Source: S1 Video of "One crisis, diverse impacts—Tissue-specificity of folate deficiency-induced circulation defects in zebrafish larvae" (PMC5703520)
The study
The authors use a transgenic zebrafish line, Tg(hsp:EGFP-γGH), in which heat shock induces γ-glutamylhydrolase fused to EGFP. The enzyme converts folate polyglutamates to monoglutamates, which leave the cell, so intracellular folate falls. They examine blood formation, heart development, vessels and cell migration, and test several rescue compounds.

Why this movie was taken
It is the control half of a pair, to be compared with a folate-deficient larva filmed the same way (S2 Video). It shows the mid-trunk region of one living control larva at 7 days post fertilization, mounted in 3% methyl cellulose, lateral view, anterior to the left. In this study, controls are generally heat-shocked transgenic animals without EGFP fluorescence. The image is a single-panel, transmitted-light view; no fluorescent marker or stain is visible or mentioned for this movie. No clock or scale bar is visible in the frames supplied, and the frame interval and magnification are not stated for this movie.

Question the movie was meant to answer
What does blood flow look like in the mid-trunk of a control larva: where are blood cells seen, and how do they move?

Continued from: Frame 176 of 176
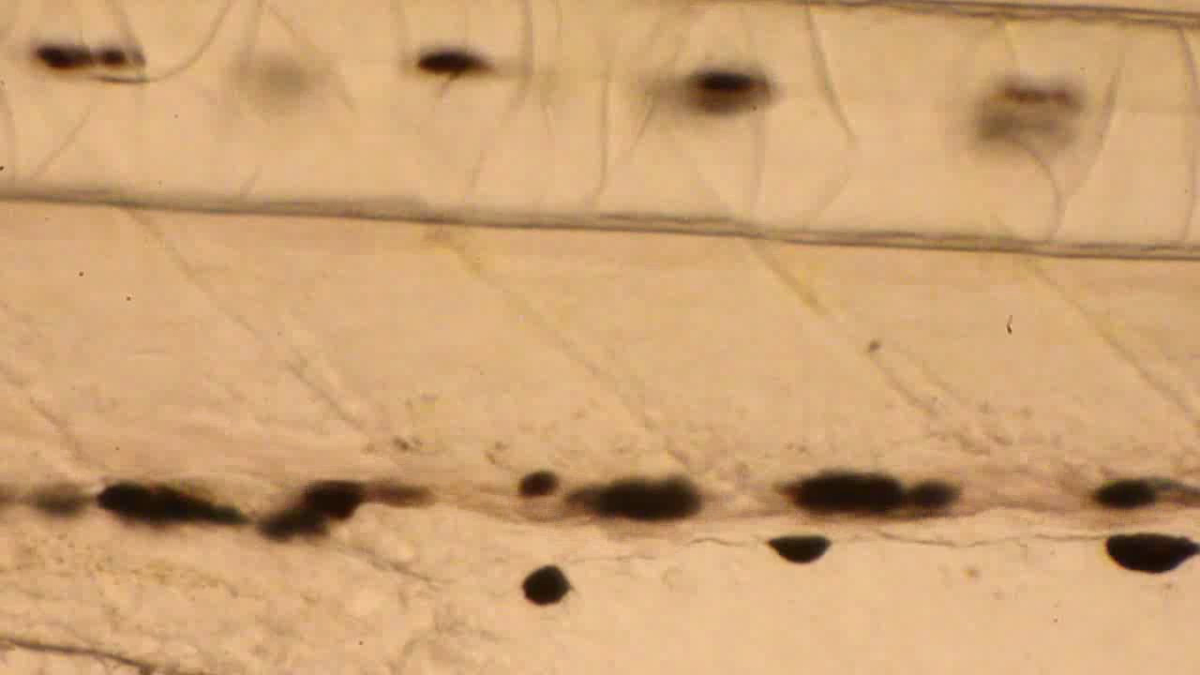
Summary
The larva's trunk shows a working circulation throughout the movie. In a narrow band beneath the notochord, faint blood texture moves tailward by roughly a third of a muscle segment per frame, which identifies the dorsal aorta. In the wider pinkish strip around and above the ventral melanophores, erythrocytes move headward by about a tenth of a segment per frame, which identifies the posterior cardinal vein. Notochord and muscle show no such travel once whole-body movement is removed.

Segmental vessels connect these streams. Small bodies pause at aortic branches and then move dorsally (frames 12–14, 34–37 and 147–151), as erythrocytes entering segmental arteries would. Other cells descend in single file and join the vein, notably in the headward segment (frames 19–33 and 75–86) and mid-trunk (frames 126–138). A fixed speck near the headward path is separate from these cells.

The vein never visibly stops, reverses, pools or empties. Its headward speed falls by about a fifth in the last part (frames 138–176), for unknown reasons. The trunk shakes until about frame 20, then dips ventrally near frames 52, 72, 89, 104, 123, 143 and 164 without segmental contraction.

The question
The movie answers both parts. Blood cells are in the dorsal aorta, the cardinal vein and several segmental vessels. They move tailward in the aorta, headward in the vein, dorsally in segmental arteries and ventrally in segmental veins. Zebrafish trunks normally mix arterial and venous segmental vessels in roughly equal numbers (PMC6737902). Streaks that strengthen and fade are mostly moving, unevenly packed cells.

Speeds can only be given per frame, because frame interval and scale are unknown, and aortic speed is approximate. A heartbeat rhythm could not be separated from noise. Elsewhere, aortic cell speed varies with each beat but no longer reverses after day two (PMC1955438), so absence of a measured pulse here does not mean steady flow. In the paired folate-deficient larva, the same approach found no continuous aortic stream, and sparse ventral cells crept headward several times more slowly per frame. This control therefore gives a strong contrast, though only one larva represents each condition.

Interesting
1. The trunk dips ventrally and slightly headward every 15–21 frames after frame 50, quickly down and slowly back. Jaw or gill movements, gut activity or mount movement could pull on it; video encoding has a different, 12-frame rhythm and is unlikely. The headward vein tends to pale during dips and darken afterward, but its tailward stretches do not clearly follow, so altered filling and a change in tilt or focus both remain possible. Filming heart, jaw and trunk together at a known rate would test it.

2. A yellowish, pigment-like tint marks the dorsal ends of several myosepta throughout. Xanthophores could produce it, but refraction or lens fringing is possible. Confidence is low to moderate; a xanthophore reporter or pteridine autofluorescence would decide. Because pteridines and folates are chemically related, comparison with the folate-deficient larva would be worthwhile.

3. Small dark granules persist just above the ventral melanophores, several near the ventral ends of myosepta (frames 1 to 176). They stay fixed beside moving blood, so they are not circulating cells. They could be resident leukocytes, pigment fragments or mineral. Leukocyte reporters and melanin-free larvae would separate these.

